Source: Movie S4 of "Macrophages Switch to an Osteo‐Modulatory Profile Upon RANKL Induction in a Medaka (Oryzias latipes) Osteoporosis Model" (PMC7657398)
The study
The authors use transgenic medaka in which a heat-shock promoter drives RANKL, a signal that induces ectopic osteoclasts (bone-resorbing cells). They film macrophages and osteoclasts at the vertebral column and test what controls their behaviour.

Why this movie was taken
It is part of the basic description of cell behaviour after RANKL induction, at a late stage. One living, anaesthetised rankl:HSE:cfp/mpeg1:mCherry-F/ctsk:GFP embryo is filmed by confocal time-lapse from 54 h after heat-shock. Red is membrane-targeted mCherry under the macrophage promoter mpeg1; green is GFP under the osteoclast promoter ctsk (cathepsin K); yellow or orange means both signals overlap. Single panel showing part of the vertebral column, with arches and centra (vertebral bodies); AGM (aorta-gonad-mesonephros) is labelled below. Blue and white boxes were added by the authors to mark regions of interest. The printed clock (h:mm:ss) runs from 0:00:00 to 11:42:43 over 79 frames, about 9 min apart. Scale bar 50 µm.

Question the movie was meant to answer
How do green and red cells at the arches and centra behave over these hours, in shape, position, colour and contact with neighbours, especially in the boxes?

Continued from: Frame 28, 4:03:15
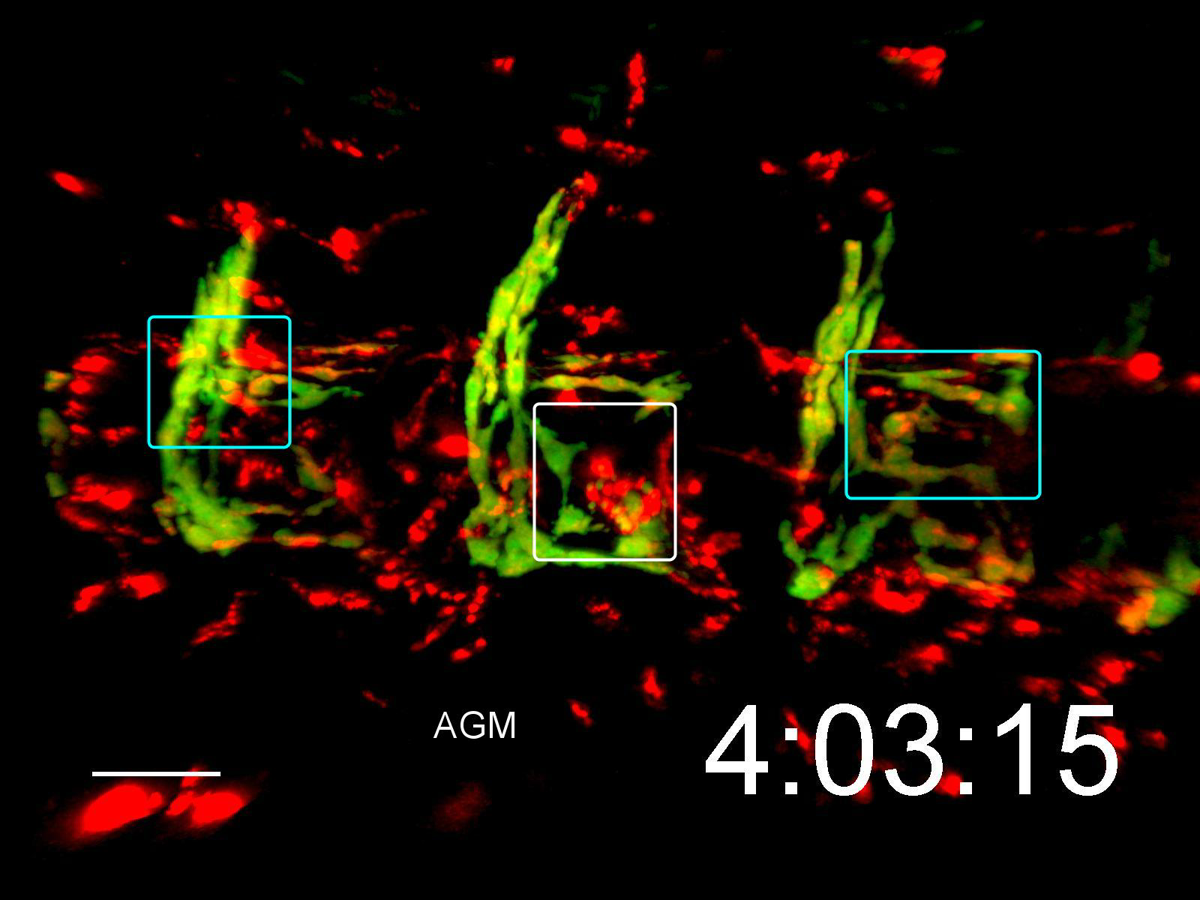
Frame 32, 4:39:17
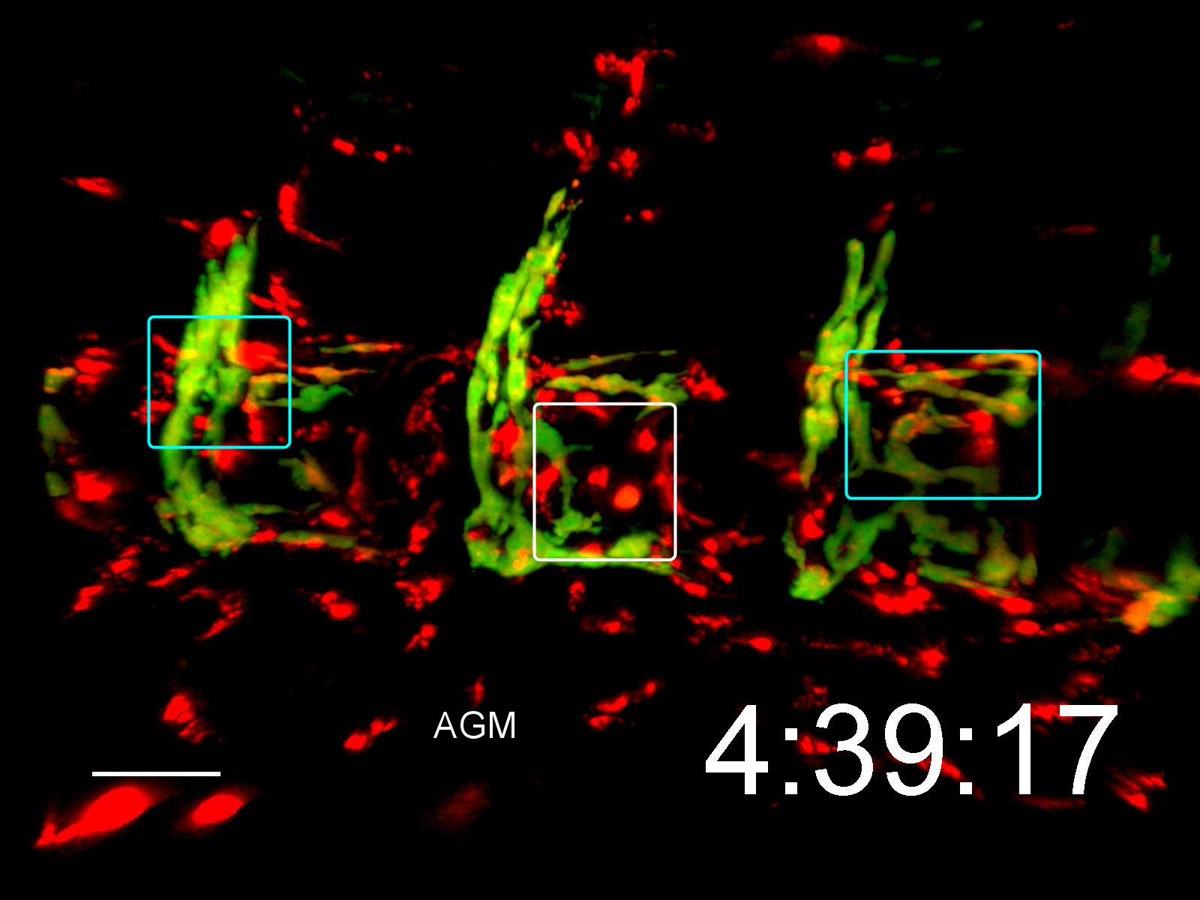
The macrophages appear to finish clearing the collapsed osteoclast, strengthening the efferocytosis reading. In the white box, the scattered beads give way by 4:12 to fewer, larger round ctsk-positive inclusions within the mpeg1-positive cluster. By 4:21 most have faded or merged, and by 4:30 the cluster loosens into separate rounded macrophages. One stays double-positive through 4:39, its ctsk signal now diffuse, so it probably carries engulfed GFP rather than having begun to differentiate, though this is not proven. Acidifying phagosomes could explain the loss: GFP dims at low pH and is then degraded, while mCherry resists acid better.

Clearance leaves a gap in the meshwork, with about four-fifths of the ctsk-positive area where the mass stood now gone, but the ctsk-positive cells along the ventral edge remain. The arch-side osteoclast also survives, with macrophages touching its thin neck. Another macrophage lodges between the strands of the second arch from 4:12 without visible harm to them, so contact alone does not predict removal.

On the ventral side of the third centrum, both stationary mpeg1-rich cells now look increasingly like osteoclasts: ctsk about matches mpeg1 in one and exceeds it in the other, with little change in position. Differentiation in place explains this gradual exchange better than passing overlap.

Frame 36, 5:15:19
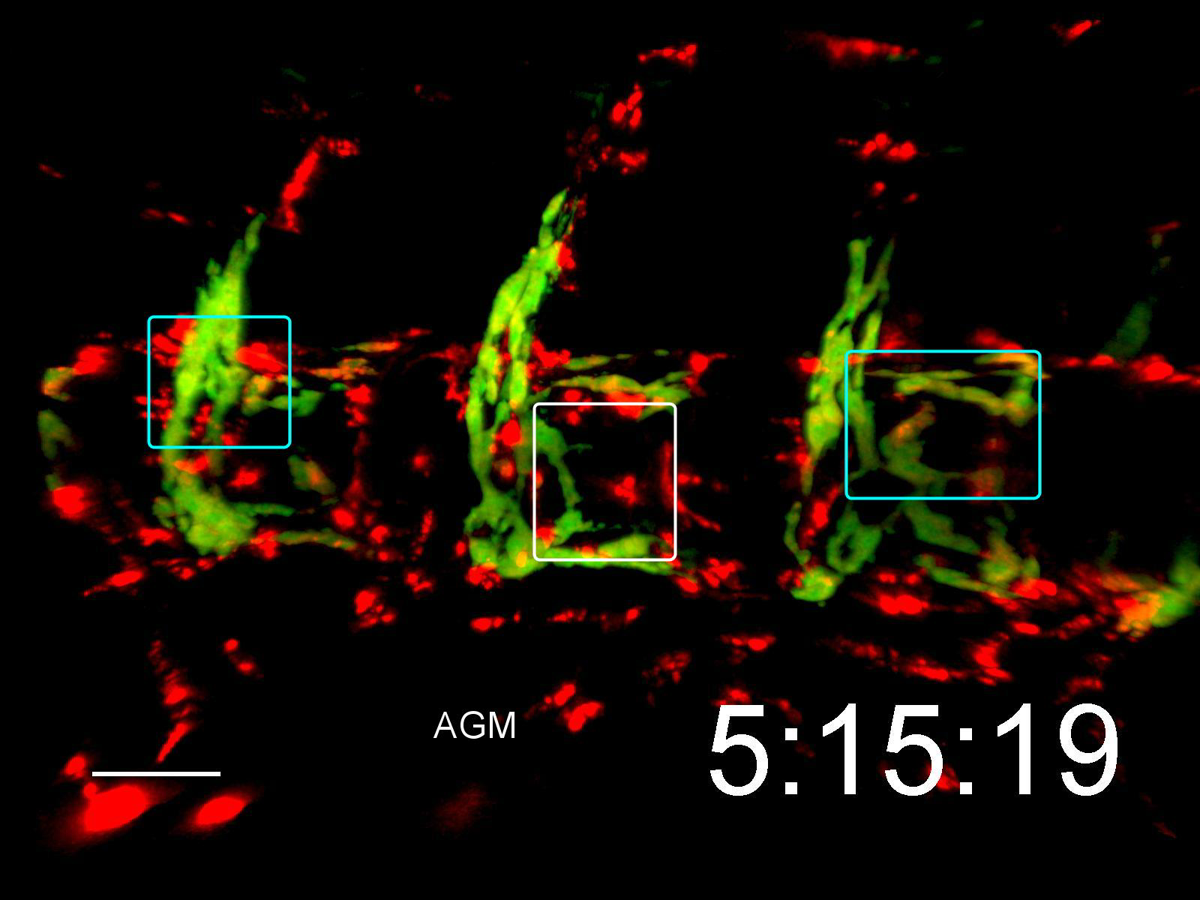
The macrophages finish clearing the white box and disperse, as expected once debris is gone. The rounded double-positive macrophage moves dorsally and keeps a weak, diffuse ctsk signal at 4:48, 4:57 and 5:06, about half its 4:39 level by then but still well above that of its mpeg1-only neighbours. By 5:15 it can no longer be separated from the osteoclast strand above. Slow fading fits degradation of engulfed GFP better than osteoclast differentiation, in which ctsk signal should hold or rise, but a shift in depth could contribute. By 5:15 one irregular macrophage remains near the middle. No osteoclast has grown into the gap, so the meshwork is not repaired on this timescale. The arch-side osteoclast keeps its neck.

In the right blue box, an osteoclast pulls back its hooked process: the tip turns ragged by 4:48, then shortens into a blunt, partly double-positive stump. Its base stays in place and no spreading beads appear, so this looks like cytoskeletal retraction rather than collapse. The macrophage lodged farther along the centrum fades meanwhile. Below the third arch, a macrophage stays beside intact osteoclasts, again showing that contact need not lead to removal.

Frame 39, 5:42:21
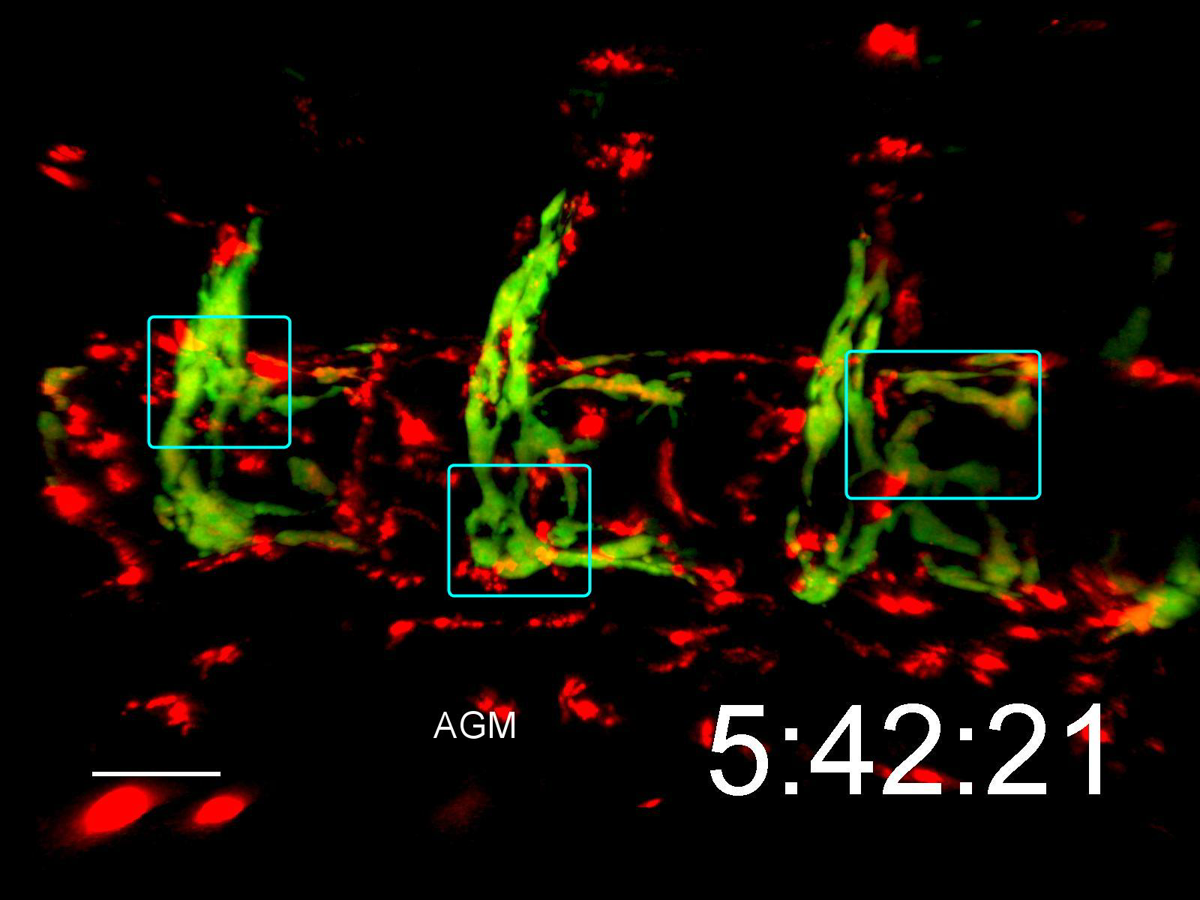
Macrophages now leave the cleared site on the second centrum while others work closely against surviving osteoclasts. The few in the gap split up and are mostly gone by 5:42, apart from a curved one that keeps its place at the far edge. No osteoclast refills the gap, and the arch-side cell survives.

Below the third arch, the lodged macrophage rounds up by 5:24 and settles onto the ventral osteoclast. From 5:33 small double-positive spots appear at their interface, while the finger-like process beside it looks shorter and broken. The macrophage may be nibbling or clearing the process, though stacking could give the same spots. The osteoclast body persists, and its ring-shaped neighbour closes its opening and stretches into a strand toward it.

In the right blue box, a macrophage appears to travel along the lower strand toward the arch within 18 minutes, leaving the osteoclast intact. The retracted stump dims further in mpeg1 while its ctsk holds steady. This continues a decline spread over hours, so the osteoclast is probably losing macrophage reporter rather than being uncovered by a passing cell.

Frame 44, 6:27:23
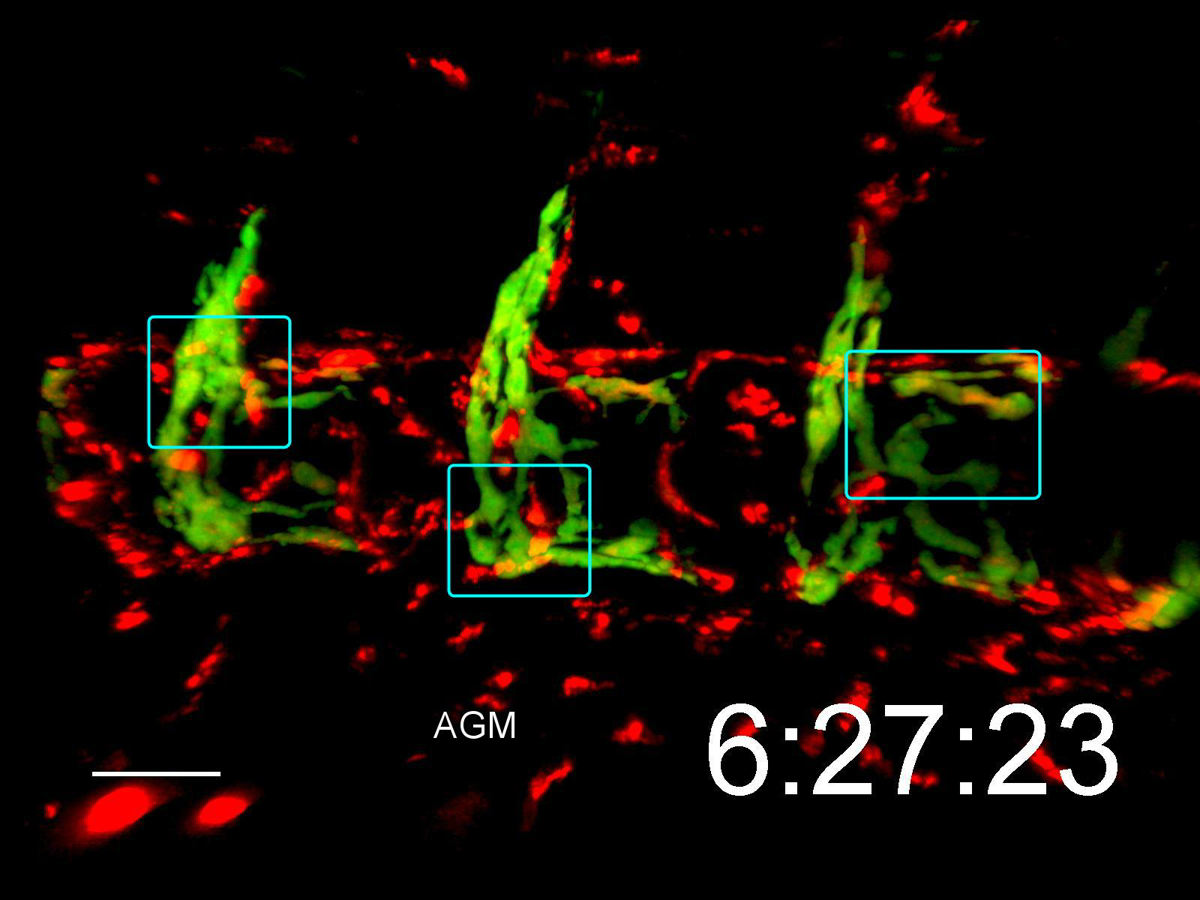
Osteoclasts rebuild processes while staying fixed to bone, so retraction here is reversible. In the right box, the blunt stump regains a slender hooked tip, which supports cytoskeletal remodelling. The cell is now mostly ctsk-only: its mpeg1 has faded gradually at steady ctsk, as expected if it is switching off macrophage character, although bleaching could add to the loss. The macrophage on the lower strand there moves toward the arch-side corner and is still present at 6:27.

In the box at the base of the second arch, a macrophage stretches down through the gap between osteoclast strands. From 6:09 a double-positive zone builds where it meets the ventral osteoclast and persists to 6:27. Sustained close contact, uptake or stacking could explain this; the osteoclast shows no collapse.

Below the third arch, the macrophage thins over the osteoclast, yet a ctsk-positive finger is visible again by 6:18–6:27. My nibbling interpretation is therefore weakened: the process was probably masked or regrew. On the second centrum the curved macrophage hardly moves, resembling a resident cell among patrolling neighbours. The cleared gap stays open, but by 6:27 the upper osteoclast has put out short ventral processes at its edge.

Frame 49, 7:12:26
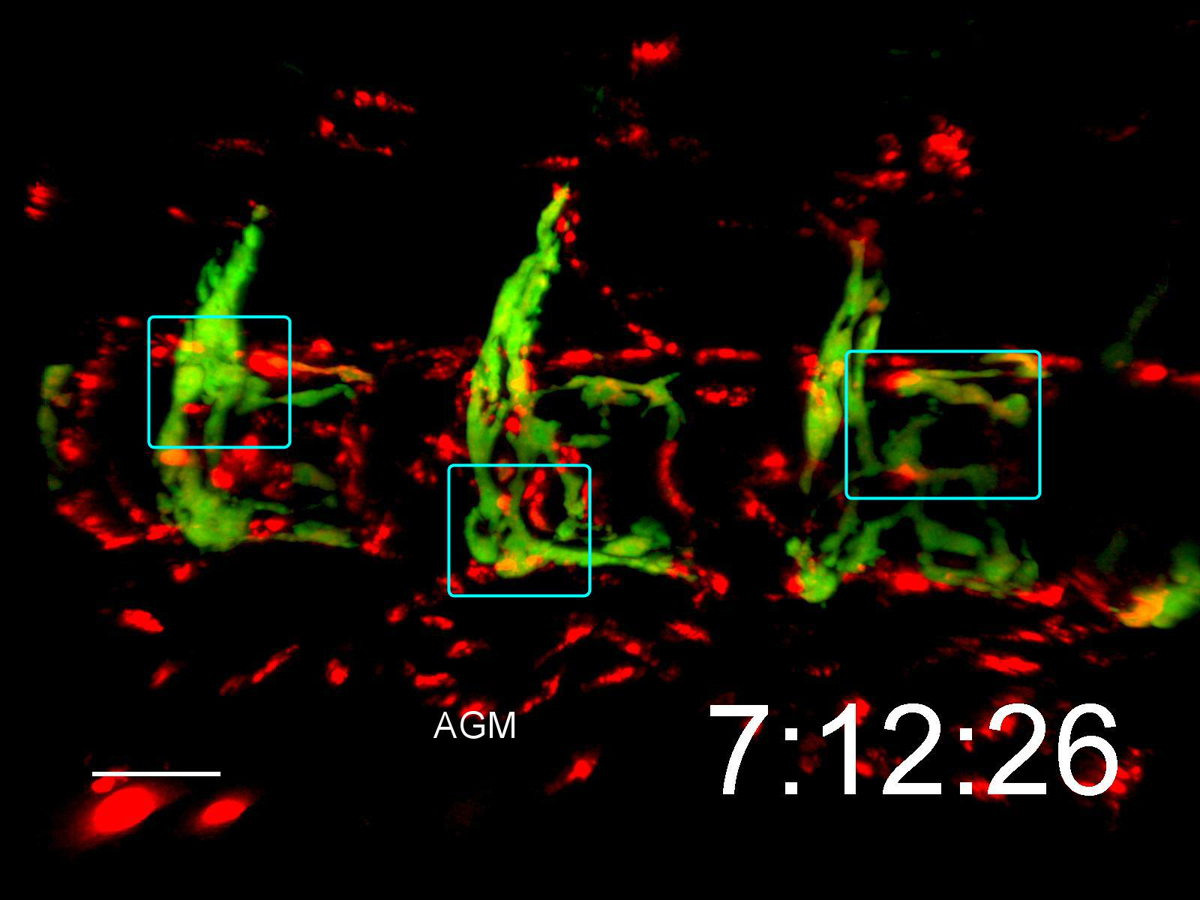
Osteoclasts are extending processes along the second centrum, so the cleared area is approached from its edge. The upper strand lengthens its far-side process until the tip reaches the curved macrophage by about 6:45 to 6:54 and stays close to it to 7:12. Nearer the arch the same strand broadens ventrally and lets down a second short process, so ctsk-positive cover in the dorsal part of the white-box area more than doubles. The centre remains empty. Below the third arch, the osteoclast beside the rounded cell similarly extends an arm that now appears to touch the neighbouring meshwork; fusion cannot be judged.

In the box at the base of the second arch, the macrophage broadens, then by 7:12 draws into a crescent between the strands. The double-positive zone on the ventral osteoclast shrinks while that cell remains intact, favouring close contact or stacking over uptake. In the right box, a double-positive spot on the lower strand appears only at 7:12, too abruptly for new GFP, so probably a passing macrophage. Elongated macrophages continue to move between column and AGM, with no clear ctsk gain.

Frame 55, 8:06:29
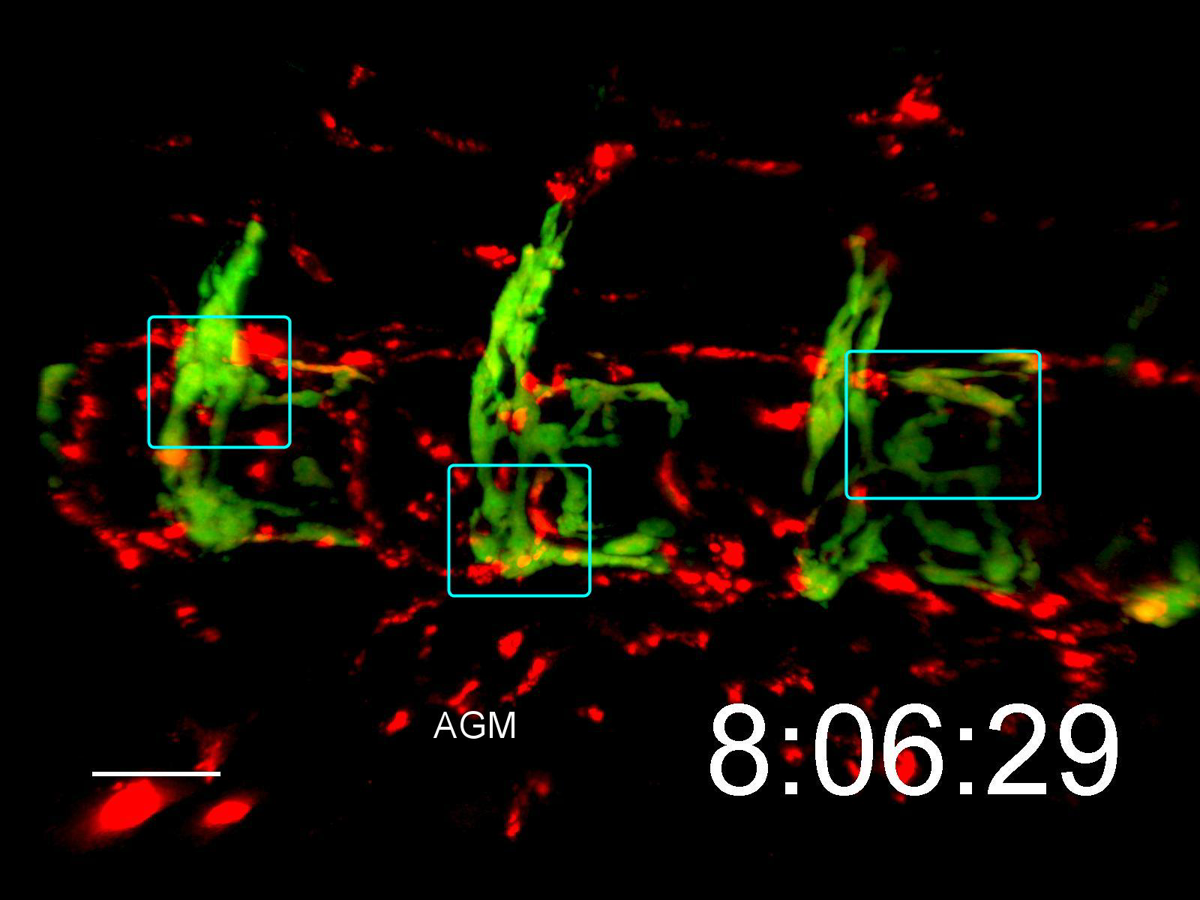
Macrophages now gather between the second and third centra, apparently around a target other than an osteoclast. From 7:48 they collect just beyond the tip of the second centrum's ventral osteoclast, and by 7:57 they form a cluster of rounded, partly ring-like mpeg1 profiles that persists to 8:06. These could be vacuole-filled phagocytes clearing unlabelled debris, or simply clumped or blebbing cells. No ctsk-positive beads appear, unlike in the earlier collapse, and the osteoclast beside them stays intact.

In the right box, the double-positive spot on the lower strand is gone by 7:21, supporting a passing macrophage. The upper osteoclast there loses its blunt end, while a faint ctsk-positive process spans toward it from the lower strand. At the second arch, a double-positive patch near the tip appears at 7:57 and vanishes by 8:06, again pointing to stacking.

On the second centrum the osteoclasts redistribute their growth. The far-side process draws back slightly from the curved macrophage by 8:06, while nearer the arch the upper osteoclast sends a slender process that by about 7:57 appears to meet an arm of the arch-side cell. The dorsal edge of the cleared area is therefore being covered, but its centre is still empty.

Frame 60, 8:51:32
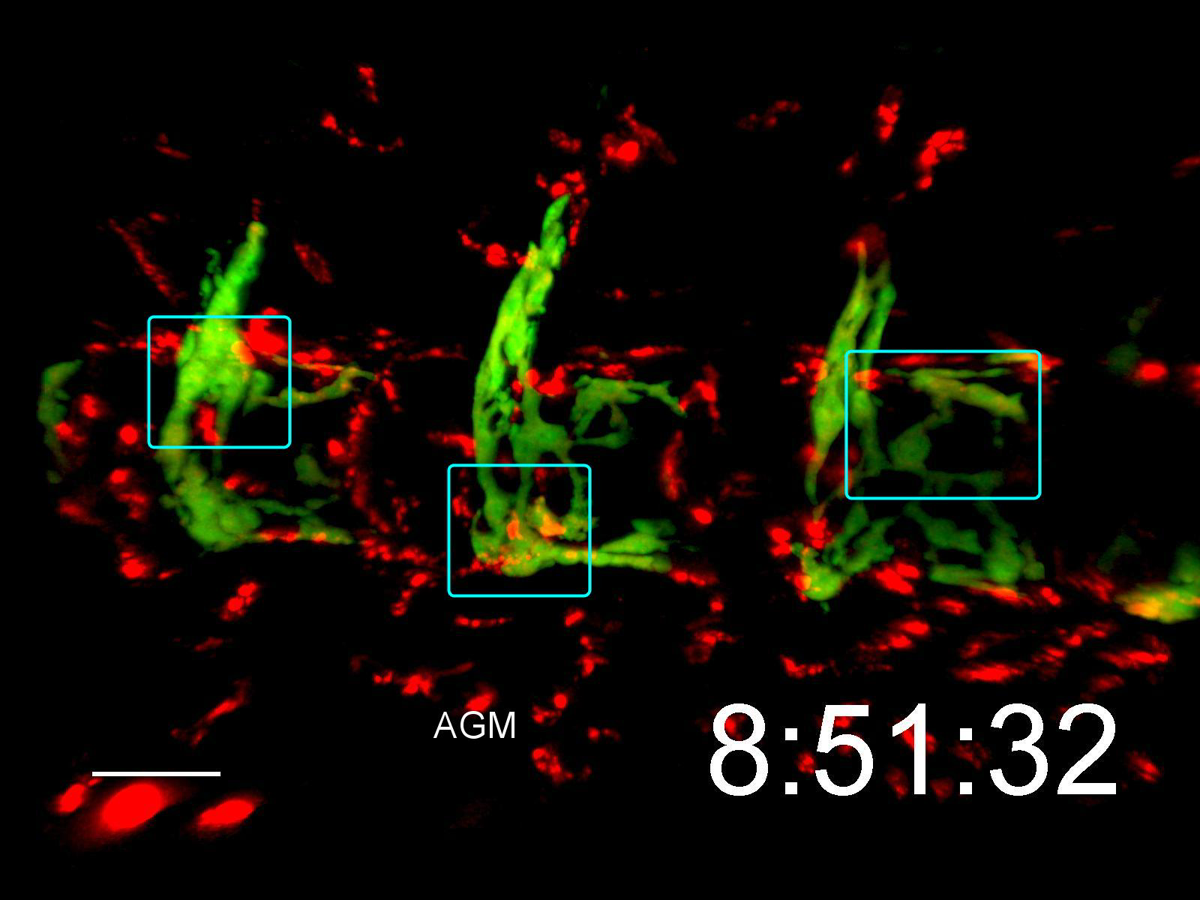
A macrophage in the box at the base of the second arch may now be acquiring osteoclast material. Its crescent between the strands holds at 8:15, mpeg1-only except for a faintly double-positive upper end, then from about 8:33 turns strongly double-positive while shortening. By 8:51 a compact, irregular double-positive body sits wedged between the ventral osteoclast and the foot of the arch-side osteoclast. Three consecutive time points make a passing overlap less likely. Uptake of osteoclast fragments or membrane fits this speed better than new ctsk expression, but an osteoclast lobe pushing beneath the macrophage, close stacking or fusion is not excluded. The osteoclast strands survive, so any loss is local.

The macrophage cluster between the second and third centra disperses within about 20 minutes, leaving no ctsk-positive debris, which fits transient aggregation or a finished clearance. Macrophages also visit the rounded osteoclast below the third arch at 8:15, withdraw, and return by 8:51 without evident damage.

In the right box, the faint process between strands becomes beaded, so that link is unstable. On the second centrum, the far-side process shortens further, but the upper osteoclast thickens nearer the arch until it and the arch-side cell's arm enclose a small opening. The centre of the cleared area stays empty.

